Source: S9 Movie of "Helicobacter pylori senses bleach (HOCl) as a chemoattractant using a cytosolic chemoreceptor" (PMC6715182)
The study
The authors rebuild the signalling complex of TlpD, CheW and CheA from purified proteins to test possible ligands, and film live H. pylori to test whether and how swimming responds to hypochlorous acid (HOCl, bleach), an oxidant made by neutrophils during inflammation.

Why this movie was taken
It is part of a set comparing wild type and chemoreceptor mutants in buffer or HOCl. Here strain G27 tlpABC, which has TlpD as its only chemoreceptor, is in 1 mM HOCl in PBS, pH 7. Cells are mixed with the solution and imaged immediately, so they are immersed in it; there is no point source. Single panel, transmitted light (methods say brightfield), 20× objective, 37°C, no fluorescent marker. Methods give 30 s recordings at 25 frames per second; the timing of this file is uncertain and no clock is printed. Scale bar 100 µm (printed "100 uM"). The matching buffer control is a separate movie.

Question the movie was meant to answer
How do bacteria with TlpD as their only chemoreceptor swim in HOCl, and how often do they reverse direction?

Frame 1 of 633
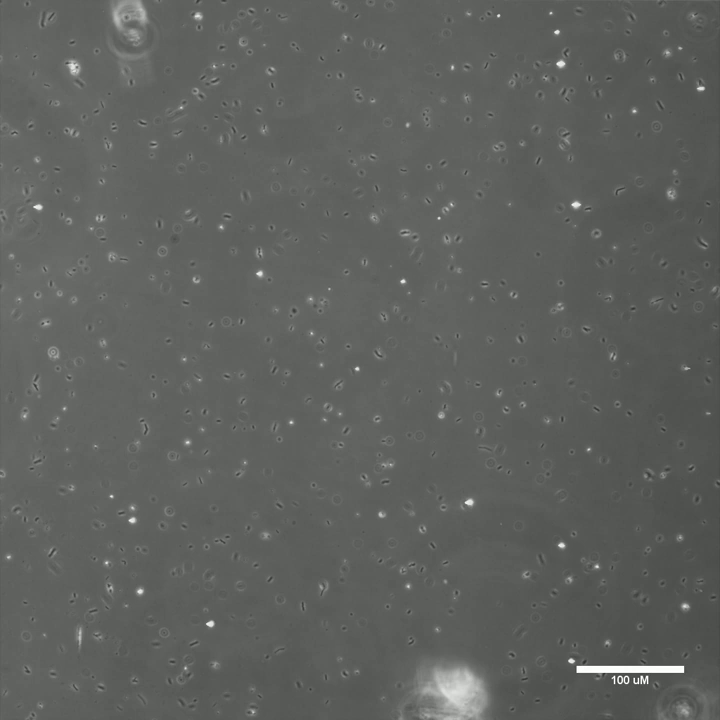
This is a suspension of *H. pylori*, short rods driven by a bundle of sheathed flagella at one pole. From other work, the flagellar motors push the cell forward when they turn counterclockwise and make it back up when they turn clockwise. Chemoreceptors set the switching rate: through CheW they control the kinase CheA, which phosphorylates CheY, and CheY-P promotes reversal. These cells keep only TlpD, a receptor in the cytoplasm, so any chemoreceptor-dependent response to HOCl has to pass through it.

Because the cells are immersed in 1 mM HOCl, they have no source to approach or flee, and reversal frequency is the readout. If TlpD lowers CheA activity, as with an attractant, runs should lengthen; if it raises it, as with a repellent, reversals should become more frequent. Oxidative damage could instead slow or stop the cells.

At the start, hundreds of rods a few micrometres long are scattered at all orientations with no obvious large-scale clustering. Some are paired or bent into a V, probably dividing or attached cells. Faint rings among the sharp rods are probably cells above or below focus, so the bacteria occupy a depth of fluid. Intact-looking rods don't prove viability, and one frame cannot show who is swimming.

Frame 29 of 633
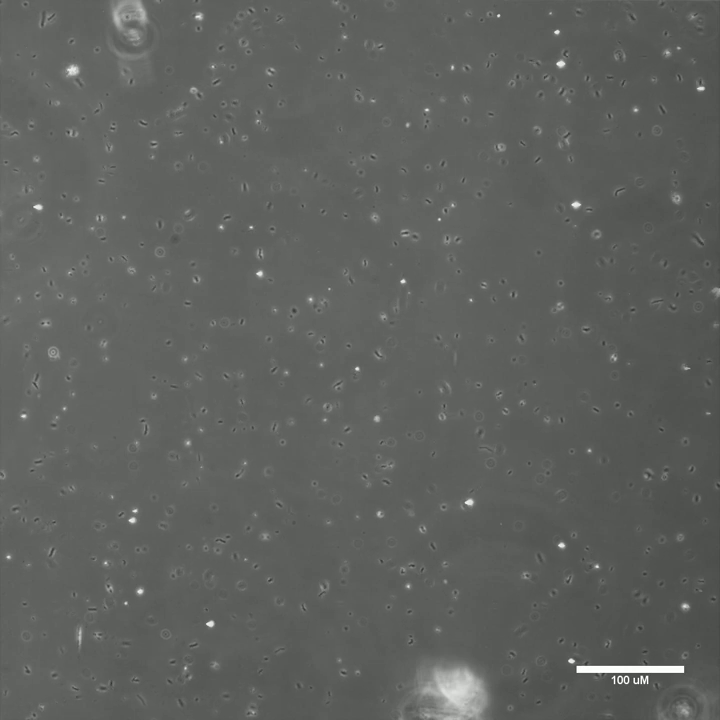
A minority of TlpD-only cells are swimming vigorously in HOCl, so 1 mM has not stopped every flagellar motor. About twenty cells each advance 10 µm or more within 28 frames, about 1.1 s if this is the recording rate; their median speed is near 24 µm/s and the fastest reach about 40. The many rods that hold position and orientation, such as the bent cell at upper right, argue against bulk flow, and these distances are far too large for Brownian motion, so flagellar thrust must drive them. Bright spots that appear late in the upper-left region are probably cells entering focus or tilting end-on.

The stationary rods may be stuck to glass, non-motile from the start or disabled by oxidant; only the buffer control can help separate these. Many faint rings also stay fixed, so some may be attached cells or debris at another depth rather than free bacteria, as I suggested earlier.

One rod in open fluid slides a few micrometres along its own axis, stops and backs out the other way, an apparent reversal. Most swimmers keep one direction, but one second is too short to say which way TlpD shifts CheA.

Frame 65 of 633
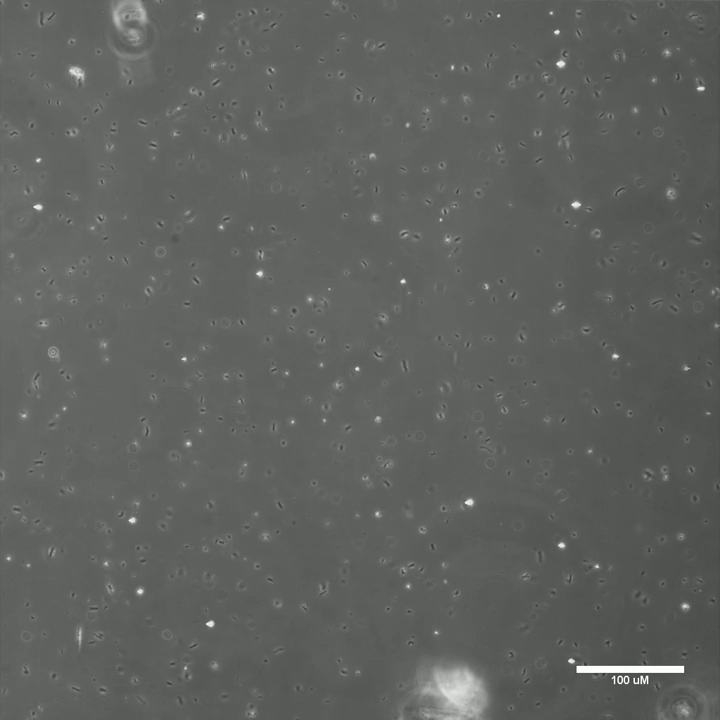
At least one TlpD-only cell is on a sustained run in HOCl. Beside a fixed, out-of-focus ring, a bright-edged cell advances diagonally away without a break, covering about 24 µm in 36 frames, some 17 µm/s if recorded at 25 frames per second. It has held the same course since the start of the movie. The ring and nearby rods hold their places, so the flagella, rather than flow, drive it. It is not among the fastest: a few rods elsewhere make smooth, gently curved runs at 40-45 µm/s.

None of these runs turns back, consistent with motors staying in one rotation sense for over a second. Another cell does reverse. A rod enters open fluid near the lower edge, halts, then leaves along the line it came in on without turning its body, as expected if its polar flagella switched rotation. CheA therefore still makes enough CheY-P for some switching in HOCl. A single reversal cannot give a rate.

Elsewhere, rods appear in and leave open fluid, while many, including the bent cell, remain fixed. There is no obvious overall loss of motility so far.

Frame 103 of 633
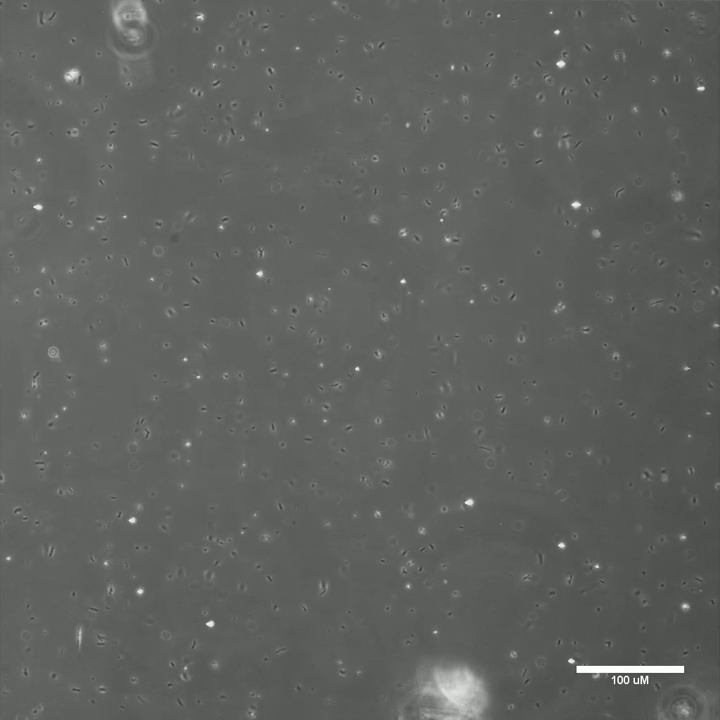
Some TlpD-only cells reverse in HOCl, about 4 s into the recording if it runs at 25 frames per second. In the upper half, a dark rod runs in one direction, stops near frame 90 and backs about 10 µm along its own path over some 0.7 s. Near the left edge, another swimmer reaches a resident cell and retreats the way it came. Retracing with the body still in line is what a switch in polar motor rotation produces, so CheY-P has not vanished from these cells.

Most swimmers nevertheless keep going. Two rods cover some 65 µm each at about 43-45 µm/s on smooth arcs, and the bright-edged cell continues its diagonal run. HOCl has not visibly shut down motility.

Two compact bright spots also appear one after the other in the upper-left region and then hold position. They may be swimmers that arrived and caught on the glass, perhaps standing on one pole, or resident cells that tilted end-on. If they arrived, some stationary cells here could be recently attached swimmers rather than oxidant-disabled ones.

Attachment and exit from focus cut tracks short, so fewer visible reversals would not by themselves mean lower CheA activity.

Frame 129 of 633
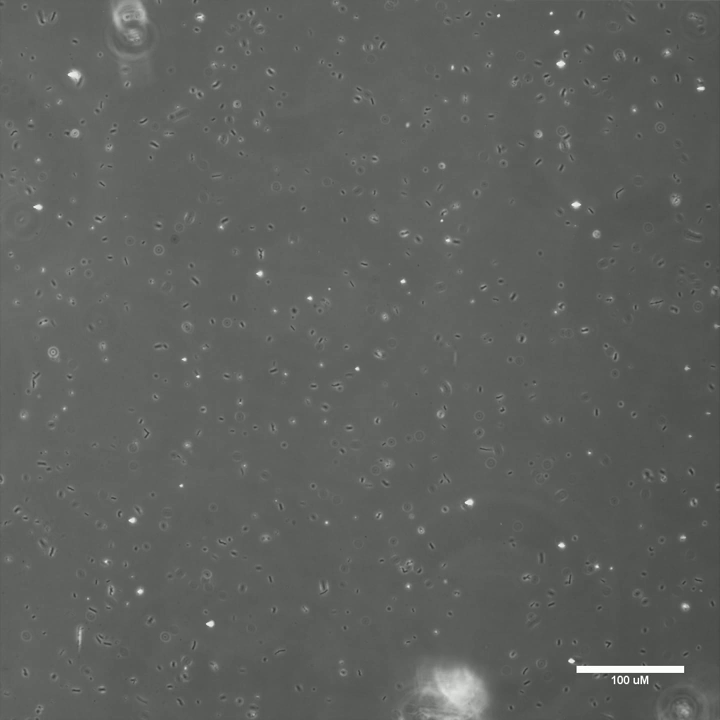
Individual TlpD-only cells are still making long one-way runs through the HOCl. In the upper-left region the bright-edged cell I have been following advances about another 20 µm, roughly 20 µm/s if recorded at 25 frames per second, and its elongated image rounds into a ring, so it is probably tilting or leaving focus. Since the first frame it has covered nearly 100 µm in about 5 s without turning back. Two faster rods have likewise held smooth arcs at about 42 µm/s for more than four seconds. Another rod nearby shifts about 10 µm on a different heading while turning slightly. Differing headings among rods that hold still favour flagellar thrust over flow.

Reversals also occur: the rod that had been backing up switches again near frame 109 and resumes its first direction. Long runs beside a cell that switches twice within a second suggest that CheY-P signalling is low or variable among cells rather than absent.

A resident, blurred cell also brightens into a compact spot without moving, while a spot present earlier fades. This weakens my earlier suggestion that such spots are newly arrived swimmers caught on the glass; at least some are probably resident cells tilting end-on.

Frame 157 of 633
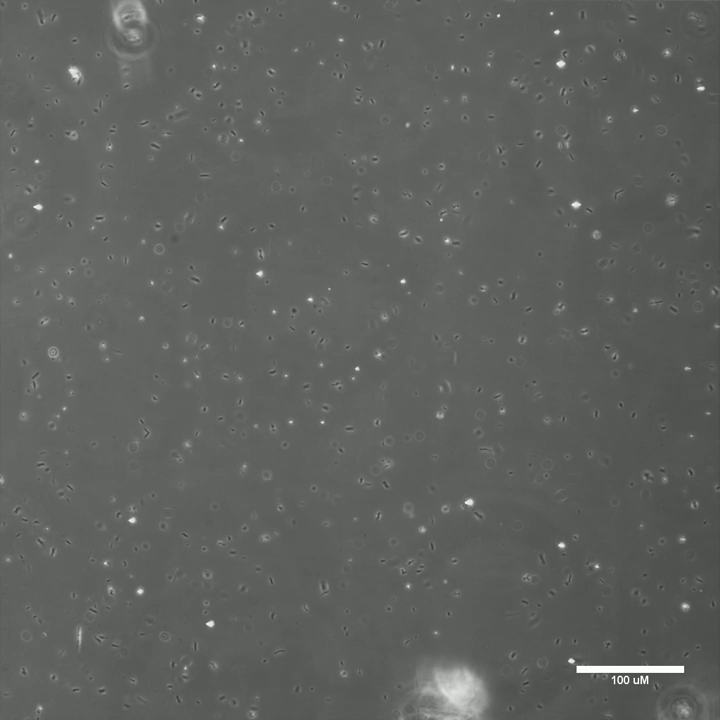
TlpD-only cells are still swimming in HOCl, at visibly different rates. The out-of-focus ring in the left-centre is the cell that ran diagonally across this area at about 19 µm/s. It now shifts only about 11 µm, roughly 10 µm/s at 25 frames per second, and bends its course while a neighbouring ring stays fixed. Its motors may be producing less thrust, or part of its path may run through the depth and be hidden. It shows that at least some rings are free cells, not only attached cells or debris. Elsewhere several rods run at 35-45 µm/s.

Reversals continue at a low rate. Toward the lower edge, a compact dark swimmer stops near frame 149 and retraces its path, so its motors have switched.

Near the large bright body in the lower centre, a rod appears on one side and later another lies on the far side, holding still for the last two samples. Linking them would need about 60 µm/s, so they are probably different cells, not one run with a pause.

Two resident cells near the centre also brighten where they are, again suggesting end-on tilting. Without a buffer comparison, these few switches do not reveal which way TlpD pushes CheA.

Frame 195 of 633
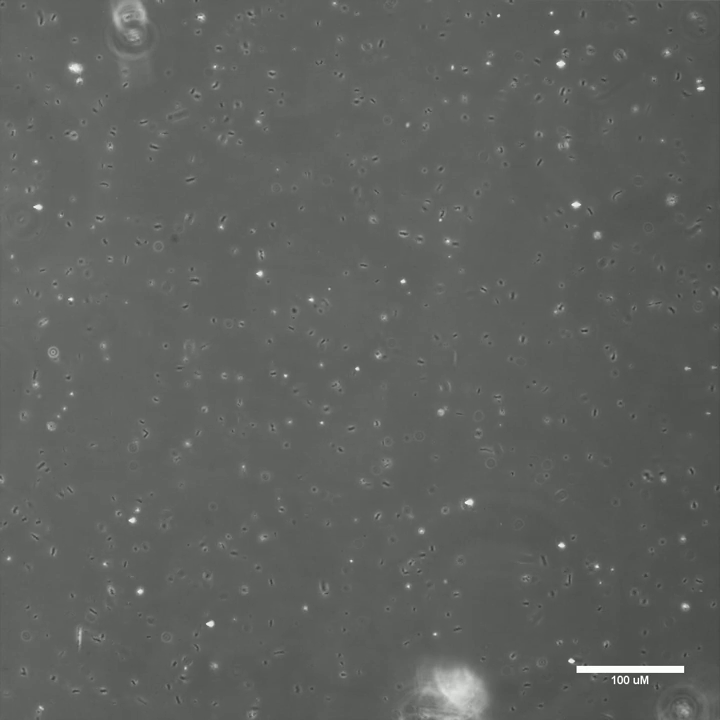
Swimming cells in HOCl switch direction here several times. The blurred ring that crossed the left-centre slows to a stop beside a bright resident cell near frame 187, then heads back along the line it came in on. Farther right, a dark rod that had been running pauses, backs about 5 µm near frame 171 and goes forward again within half a second. A third rod creeps out from a small cluster, halts near frame 159 and slides back. CheY-P is therefore still reaching the motors of at least some TlpD-only cells. The first turn, made next to another cell, could instead owe something to contact.

One slow run continues. In the upper-left region, a rod with its long axis close to its direction of travel advances about 13 µm and turns slightly while nearby cells hold their places, roughly 9 µm/s if recorded at 25 frames per second. Oxidant damage could explain the low speed, but so could natural variation or drag near the glass.

Below it, a compact bright cell broadens into a faint ring and disappears without moving sideways, probably travelling through the depth. Several other resident cells brighten or fade in place, consistent with tilting.

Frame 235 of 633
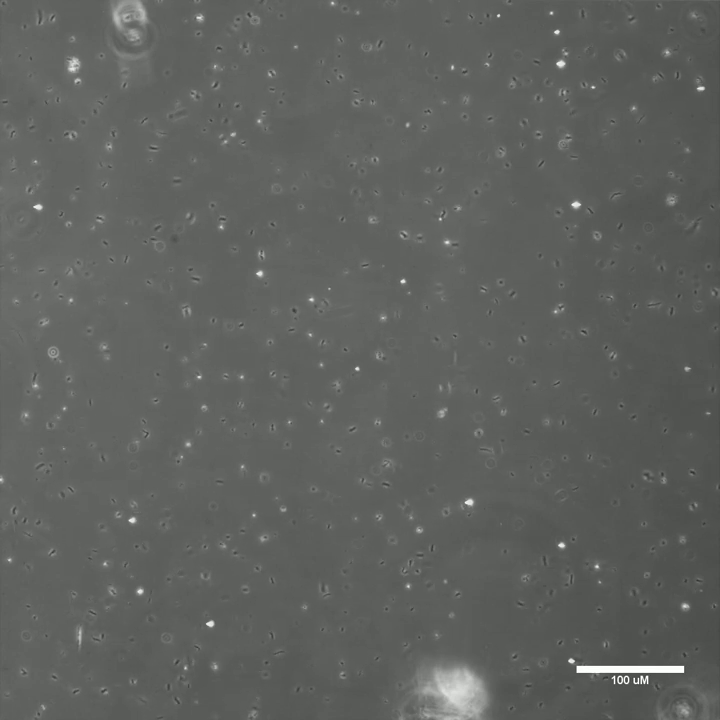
TlpD-only cells are making sustained one-way runs in HOCl, with no clear turn-back among some forty cells that each advance 10 µm or more in these 1.6 s. In the left-centre region, the blurred ring that had just reversed now moves along its own long axis by about 30-35 µm, roughly 20 µm/s if recorded at 25 frames per second, about twice its speed before it turned. In other work *H. pylori* swims faster in one rotation sense than the other (PMC7834020), so a motor switch could account for the change, though hidden vertical motion could too. It ends overlapping a nearly stationary rod. Whether it will pass, stick or back away is not yet visible.

Higher up, a rod aligned with its path advances about 13 µm in small, even steps, near 8 µm/s. It is the slow cell of the last note, now followed for about four seconds. Its steady pace argues against progressive failure of its motors over that time.

Runs this long fit low CheY-P, but without the buffer control they cannot show that HOCl, through TlpD, lowered CheA activity.

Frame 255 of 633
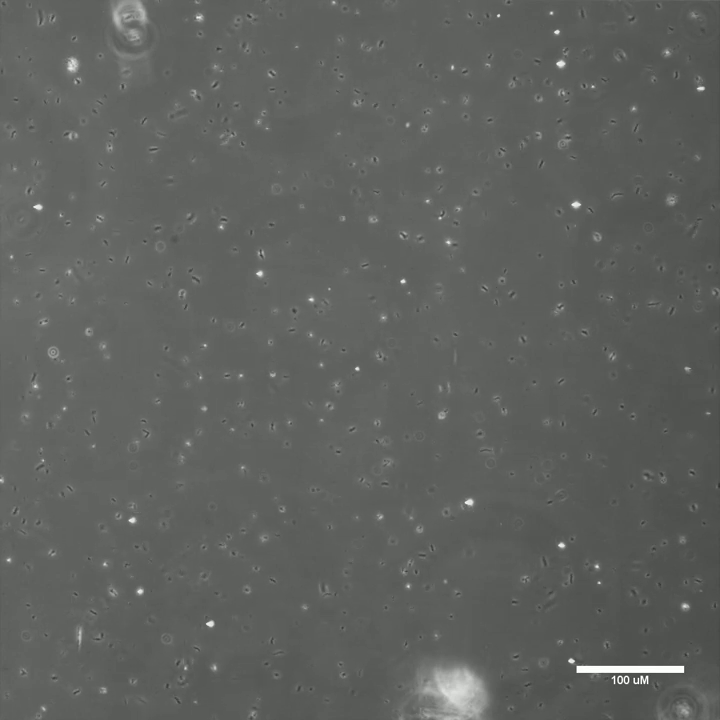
The TlpD-only swimmer that came up to a nearly stationary rod passes it without sticking. Its bright-edged, partly out-of-focus body overlaps the in-focus rod for about half a second and then draws away on the same heading, 10-15 µm farther on, at an unchanged pace near 19 µm/s if recorded at 25 frames per second. The resident rod stays where it was and only rotates. The two images differ in focus throughout, so the swimmer was probably travelling at another depth and need not have touched the rod at all. Its motors keep one rotation sense through the encounter.

Another cell does switch. Near the upper-left corner, a compact dark swimmer runs past a larger bent body, stops near frame 237 and returns along its own path.

In the upper-left cluster, resident cells that were compact bright spots become darker rods in the same places. This supports my reading that such spots are cells tilting end-on and lying flat again, so these brightness changes are not evidence of death.

Most other cells hold their places. Reversals are present but sparse, and TlpD's effect on CheA still needs the comparison with buffer.

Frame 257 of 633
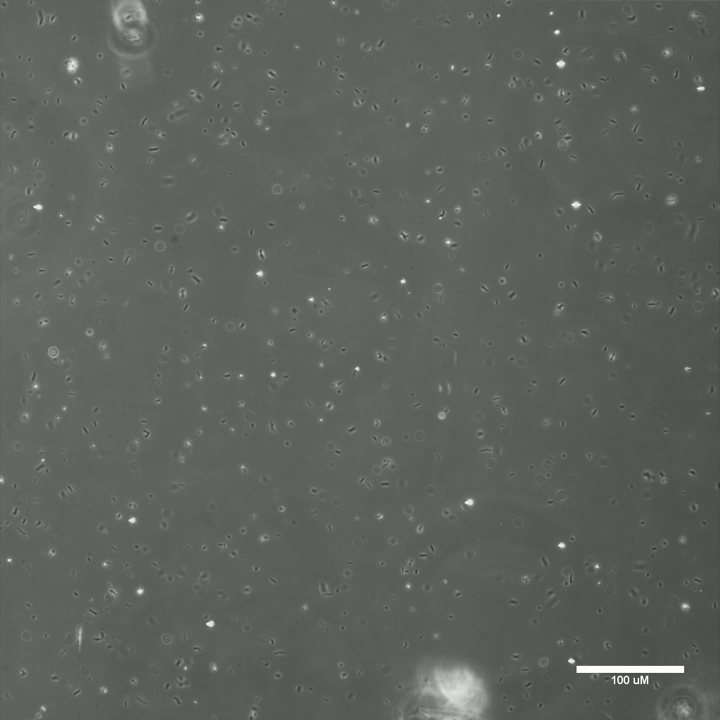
The TlpD-only population does not visibly change its swimming over these two frames, about 0.08 s at 25 frames per second. A cell swimming at the roughly 20 µm/s estimated earlier would cover less than 2 µm, under one body length, so neither a run nor a reversal could be recognised here. Resident rods keep their places and orientations.

Many faint rings and rods become distinct together across the whole field, almost certainly because the video encoding refreshed, not because cells entered focus or responded to HOCl. The sharper view shows that more cells lie out of focus, spread through depth or attached at another level, than the preceding frames revealed.

This calls for a correction: some faint cells I described as fading, vanishing or tilting in place may only have been poorly encoded, whereas the multi-body-length runs remain good evidence of flagellar thrust. TlpD's effect on CheA is no clearer.

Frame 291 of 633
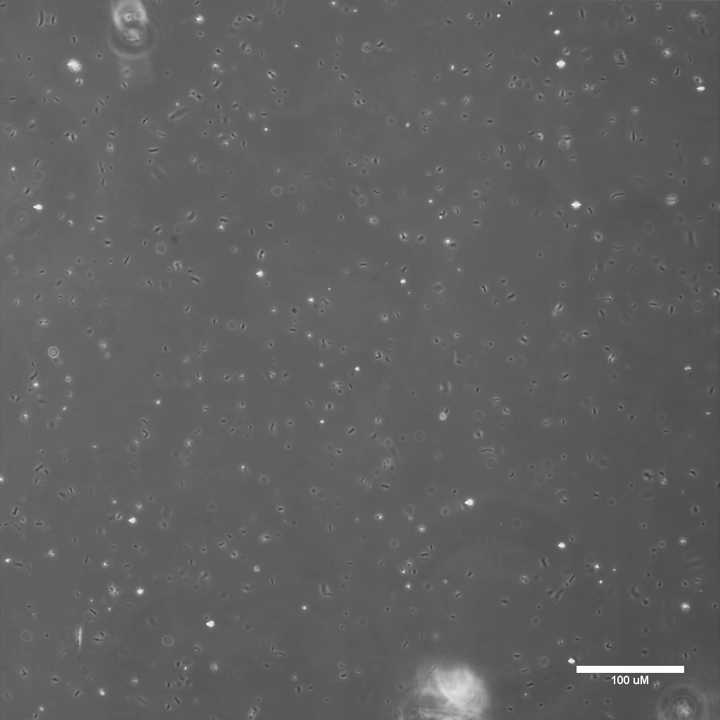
TlpD-only cells remain strongly motile in HOCl, now roughly 11-12 s into the recording at 25 frames per second. Several cross open fluid on smooth, nearly straight paths of 50-70 µm in under 1.5 s, at 40-50 µm/s, while the V-shaped cell and other resident rods hold their places. The bright-edged cell that passed the resident rod keeps its heading at about 19 µm/s. Swimmers thus differ more than twofold in speed, which could reflect thrust, swimming mode or hidden vertical motion.

One clear switch appears. Near the left edge, a swimmer following a curved path stops close to two resident rods near frame 289 and starts back along its track. Such turn-backs are few beside the many uninterrupted runs, as low CheY-P would predict, but only the buffer cells can show whether that is unusual.

A resident rod in the left-centre turns into a compact bright spot without changing place. This supports end-on tilting, perhaps of a cell held to the glass at one pole, and the change occurs well after the encoding refresh.

Many other rods stay fixed, with no obvious collective slowing.

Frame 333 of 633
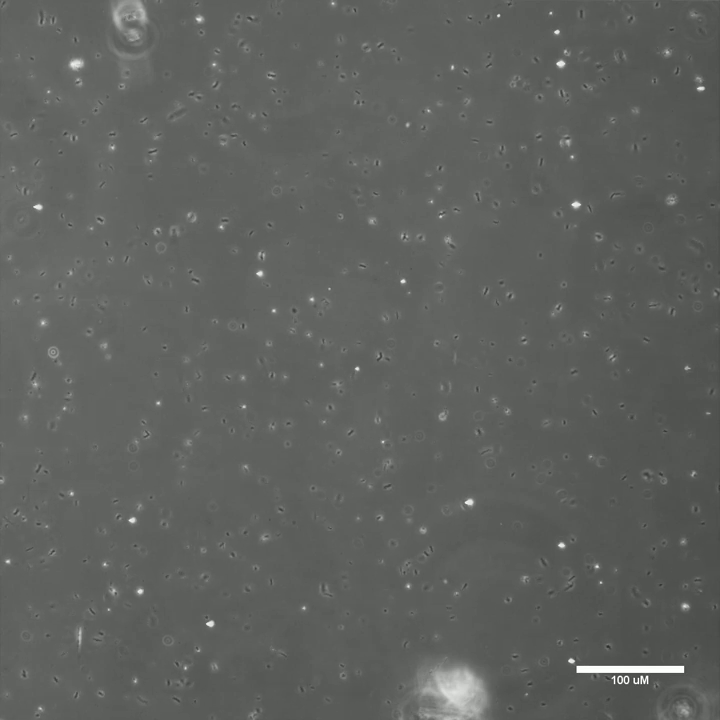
A TlpD-only cell is still on its long run in HOCl about 13 s into the recording, if it runs at 25 frames per second. In the left-centre region, the blurred, bright-edged cell leaves its place beside a resident rod, passes a fixed ring and ends roughly 30 µm away at a steady pace near 19 µm/s. It is the cell that turned back beside a bright resident, and it has now run for nearly six seconds without switching again.

Other cells do switch. Near the left edge a rod enters the field, stops near frame 297 and leaves by the way it came. Lower down, a blurred swimmer runs, halts near frame 325 and retraces its path, and a third cell makes short back-and-forth steps beside a resident. The population therefore mixes long runs with occasional reversals, so CheY-P is not lost altogether.

Beside a persistent bright body, a resident cell turns into a compact bright spot, holds that form for about half a second, then dims and regains nearly its original position. This reversible change supports tilting, probably about a point of attachment. Flagellar torque or Brownian motion could drive it, so it does not prove that its motors work.

Many cells stay fixed.

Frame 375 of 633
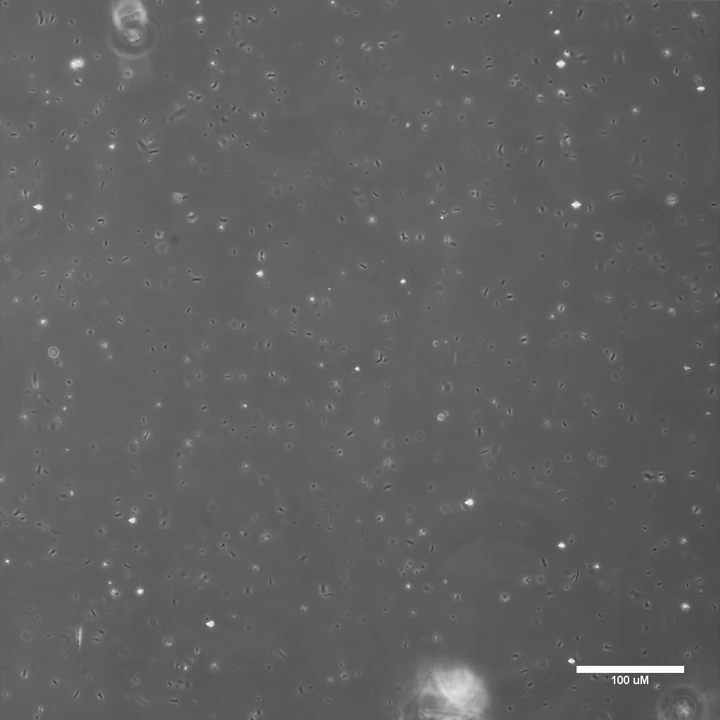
A TlpD-only cell ends the longest closely followed run here, about 15 s into HOCl if recorded at 25 frames per second. In the left-centre group of rings, the bright-edged cell travels about 31 µm past a ring that holds its place, near 18 µm/s, with a slight veer late on. Near frame 370 its elongated image closes into concentric rings and it stops. It had run about 140 µm in more than seven seconds without turning back. The rings suggest that it now stands end-on out of focus, probably caught by one pole on a surface at another depth. Stopping within a few frames fits attachment better than gradual oxidative failure, though motor arrest cannot be excluded.

Elsewhere a few swimmers reverse. One compact cell near the upper-left turns back twice within a second, and a rod near the left edge stops near frame 367 and retreats.

Higher up, one or two rods appear beside a resident rod midway through and stay close to it for at least half a second, so swimmers may be pausing or catching on the glass there. Nearby, a paired or dividing cell rotates in place, consistent with tethering. One neighbouring ring brightens into a compact spot and reopens, probably by tilting.

